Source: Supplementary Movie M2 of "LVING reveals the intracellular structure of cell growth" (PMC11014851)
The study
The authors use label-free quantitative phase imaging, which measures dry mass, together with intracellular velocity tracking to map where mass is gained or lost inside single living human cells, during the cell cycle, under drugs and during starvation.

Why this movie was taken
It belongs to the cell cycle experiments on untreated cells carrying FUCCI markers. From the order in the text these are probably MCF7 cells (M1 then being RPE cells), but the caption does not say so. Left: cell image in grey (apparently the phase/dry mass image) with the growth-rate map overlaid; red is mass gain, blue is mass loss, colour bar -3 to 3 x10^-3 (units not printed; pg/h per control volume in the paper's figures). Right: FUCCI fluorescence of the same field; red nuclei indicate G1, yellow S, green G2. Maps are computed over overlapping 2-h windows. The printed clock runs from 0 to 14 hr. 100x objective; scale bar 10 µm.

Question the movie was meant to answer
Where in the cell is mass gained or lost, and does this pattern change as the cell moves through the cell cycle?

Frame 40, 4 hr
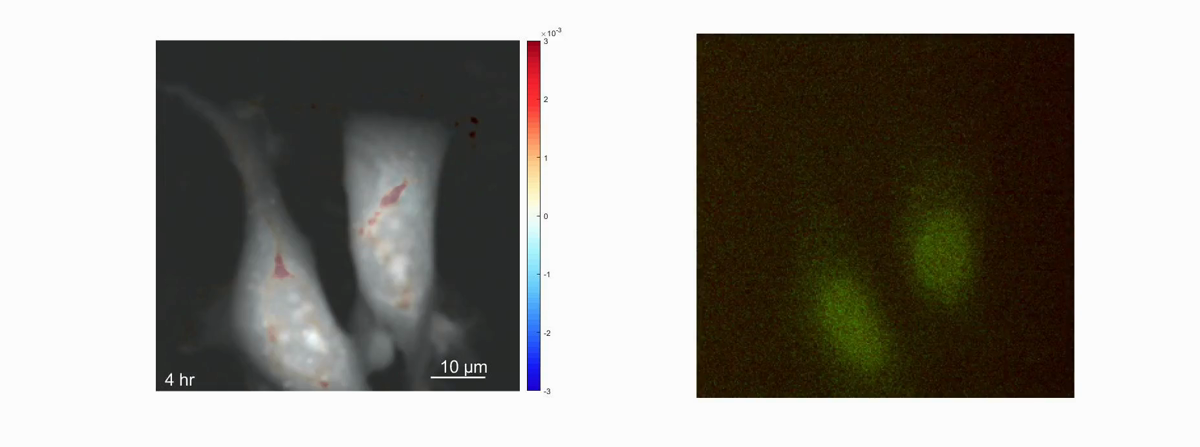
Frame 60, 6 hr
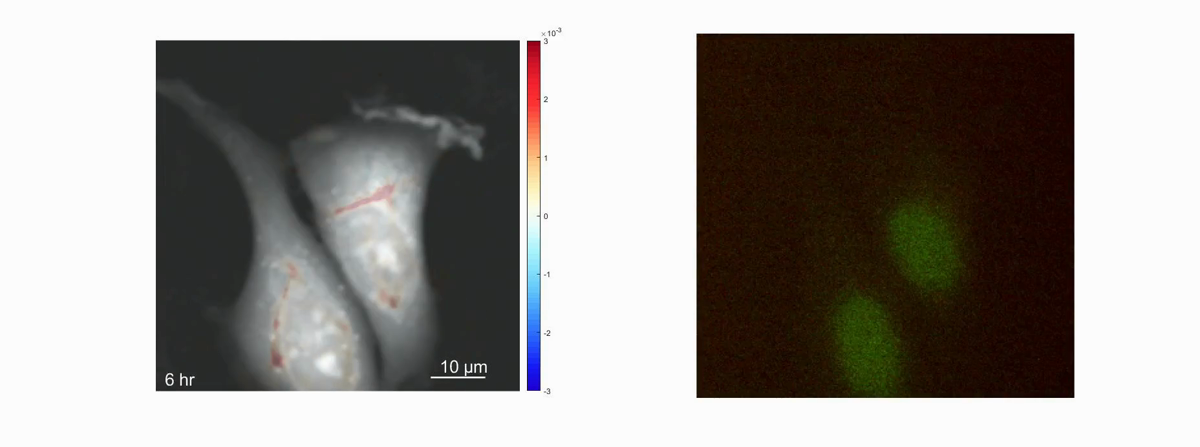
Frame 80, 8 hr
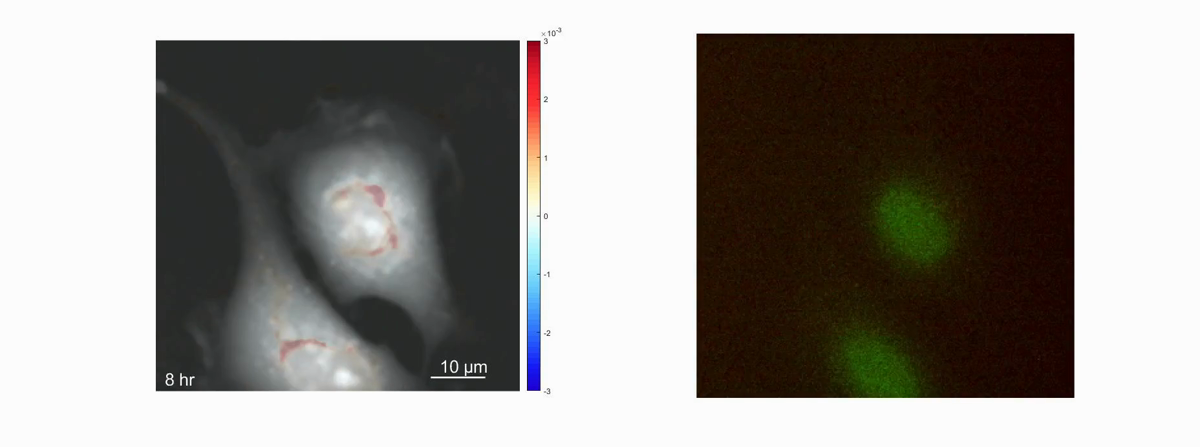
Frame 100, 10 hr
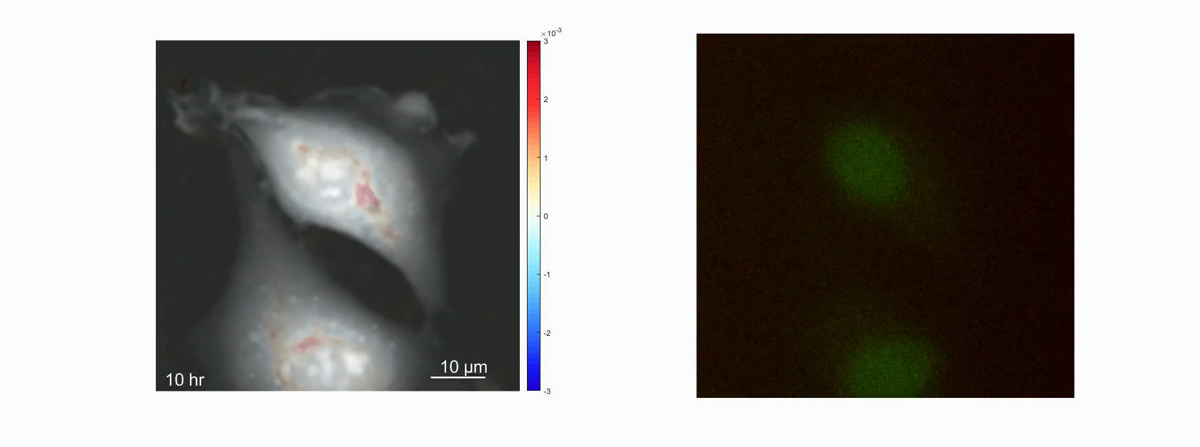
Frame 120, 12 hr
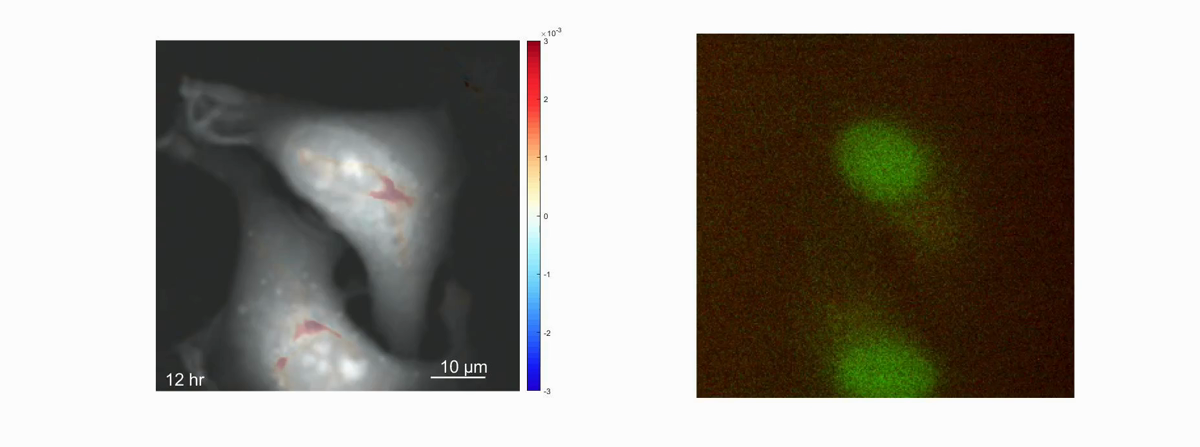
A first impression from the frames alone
Non-nuclear fluorescent haze and mass gain lie on the same side of the nucleus, and both seem to change sides together in the neighbour. Seen: at 4-5 hr a diffuse haze extends above both nuclei, where the main gain caps lie. At 12 hr a mixed-channel haze lies outside the lower pole of the neighbour's nucleus and the upper-outer side of the first cell's nucleus, again beside the main gain patches. In the neighbour, gain and haze have therefore both gone from the upper to the lower side. Inference: the gain site may follow a perinuclear compartment such as Golgi, clustered lysosomes or mitochondria, whose autofluorescence or trapped reporter gives the haze. The simpler alternative is that thick cytoplasm lies on that side and raises both haze and dry mass.

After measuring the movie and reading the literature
Glow and mass gain both follow thick cytoplasm
In one of two cells the faint glow outside the nucleus and the patches of mass gain sit on the same side and change sides once together, but both also follow where the cell is thickest, and after allowing for thickness no consistent point-by-point link is left.

What cannot be tested comes first. The movie has no organelle label, no unlabelled cell and no raw fluorescence, so the source of the haze stays unknown. The evidence is two cells and one change of side.

The reader saw haze outside the nucleus beside the strongest mass gain, both changing sides. This is clear in 1 of 2 cells. In the right cell, gain points up until about 8 hr and lower right from 10 hr, within 45 degrees of green haze in 8 of 12 images and of red haze in 9 of 12. In the left cell the counts are 2 and 4 of 12, with its nucleus partly off the frame.

Thickness makes the same turn, and gain follows it more closely: 11 and 10 of 12 images. At equal distance from the nucleus, gain and green haze correlate at about 0.4; holding thickness constant brings this to about zero in both cells, aligned or not. Gain still tracks thickness after haze is removed in 23 of 24 cell-images. A synthetic green haze at a fifth of nuclear brightness was detected; the red test was much less sensitive. Thickness-corrected angular profiles also do not agree, beating a rotation null in only 1 of 12 images per cell and channel. The paper says growth lies in regions of high mass density, and its Fig. S6 shows a one-sided green haze over the thick side of another cell.

Several results go against a pure thickness account. From 10 hr, in both cells, a compact red patch is 1.3 to 2.2 times brighter than the nucleus at similar thickness. Strong gain leans toward thickness-corrected red haze in 8 of 11 left-cell images; in the right cell it does so at 9-11 and 13 hr but not at 12 and 14 hr. Some corrected directions still match better than time-shifted pairings. In M3, one starved cell, gain overlaps LC3 beyond thickness in 13 of 13 images, yet the sides disagree in 7. Fig. 5 shows gain beside the LC3-rich side in one cell. M1 and M4 are clipped and say nothing.

An organelle cluster also adds dry mass, so correcting for thickness could hide a real link; a small probability is kept for it. For these two cells, the coincidence is best read as two signals that both rise with cytoplasmic thickness. That is an inference from the corrections, not a shown mechanism, and no wider claim about MCF7 cells is made.

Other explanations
1) A perinuclear organelle cluster (lysosomes, mitochondria, Golgi) is the gain site and gives the haze (about 17%). Test needed: organelle labels and dispersal, cannot be run here. For: compact late red patch and the left-cell red AUC; gain beside the LC3-rich side in 1 starved MCF7 cell, Fig. 5b,c; LC3-gain overlap in M3. Against: thickness-corrected pixel links centred on zero or negative; right cell inconsistent at 12 and 14 hr; haze sides mismatch in the left cell; M3 sides mismatch in 7 of 13. For Golgi specifically: not visible in refractive-index maps of HeLa (PMC6922317) and spread round the nucleus in G2 in RPE1 (PMC7290758); neither is MCF7.

2) Blur or misregistration of nuclear light (about 6%). For: best-correlation shifts of 9-15 px late. Against: late red haze exceeds nuclear red; pixel result unchanged after shifting.

3) Chance coincidence of one slow turn (about 5%). For: one event. Against: green, red, gain and thickness all turn together in that cell.

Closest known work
Nearest: PMC11014851 (source, opened). Same: gain in dense perinuclear regions; one-sided haze visible in Fig. S6b; gain beside LC3 in Fig. 5. Differs: haze and gain are never compared. Left as new: only the co-turning in one cell, which thickness also shows.
PMC9005622 (passages opened): same group, velocity with FUCCI nuclear masks; no growth map or haze.
PMC7290758 (passages opened): Golgi spreads along the nuclear envelope in S/G2 in RPE1; no mass map.
PMC6922317 (passages opened): refractive-index maps show mitochondria and lipid droplets, not Golgi or ER; no growth map.
PMC7593626 (search opening only): Golgi and centrosome reorientation in migration.
Searches found no paper linking non-nuclear FUCCI haze to mass gain.

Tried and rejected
Scattered nuclear light alone: rejected for late red haze. Misregistration: shifts up to 15 px leave the pixel result unchanged. Insensitive test: green recovers synthetic haze at 20%, red poorly. Simple division by thickness: it over-corrects green at thin edges (gain-haze difference 120 deg in both cells), so regression was preferred; in the right cell the divided red direction still agrees better than shifted pairings. M1, M4: clipped, unusable. M3: overlap but no stable side match. 0-2 hr images were not scored, because the green nucleus could not be segmented. One script failed and was replaced by a check.

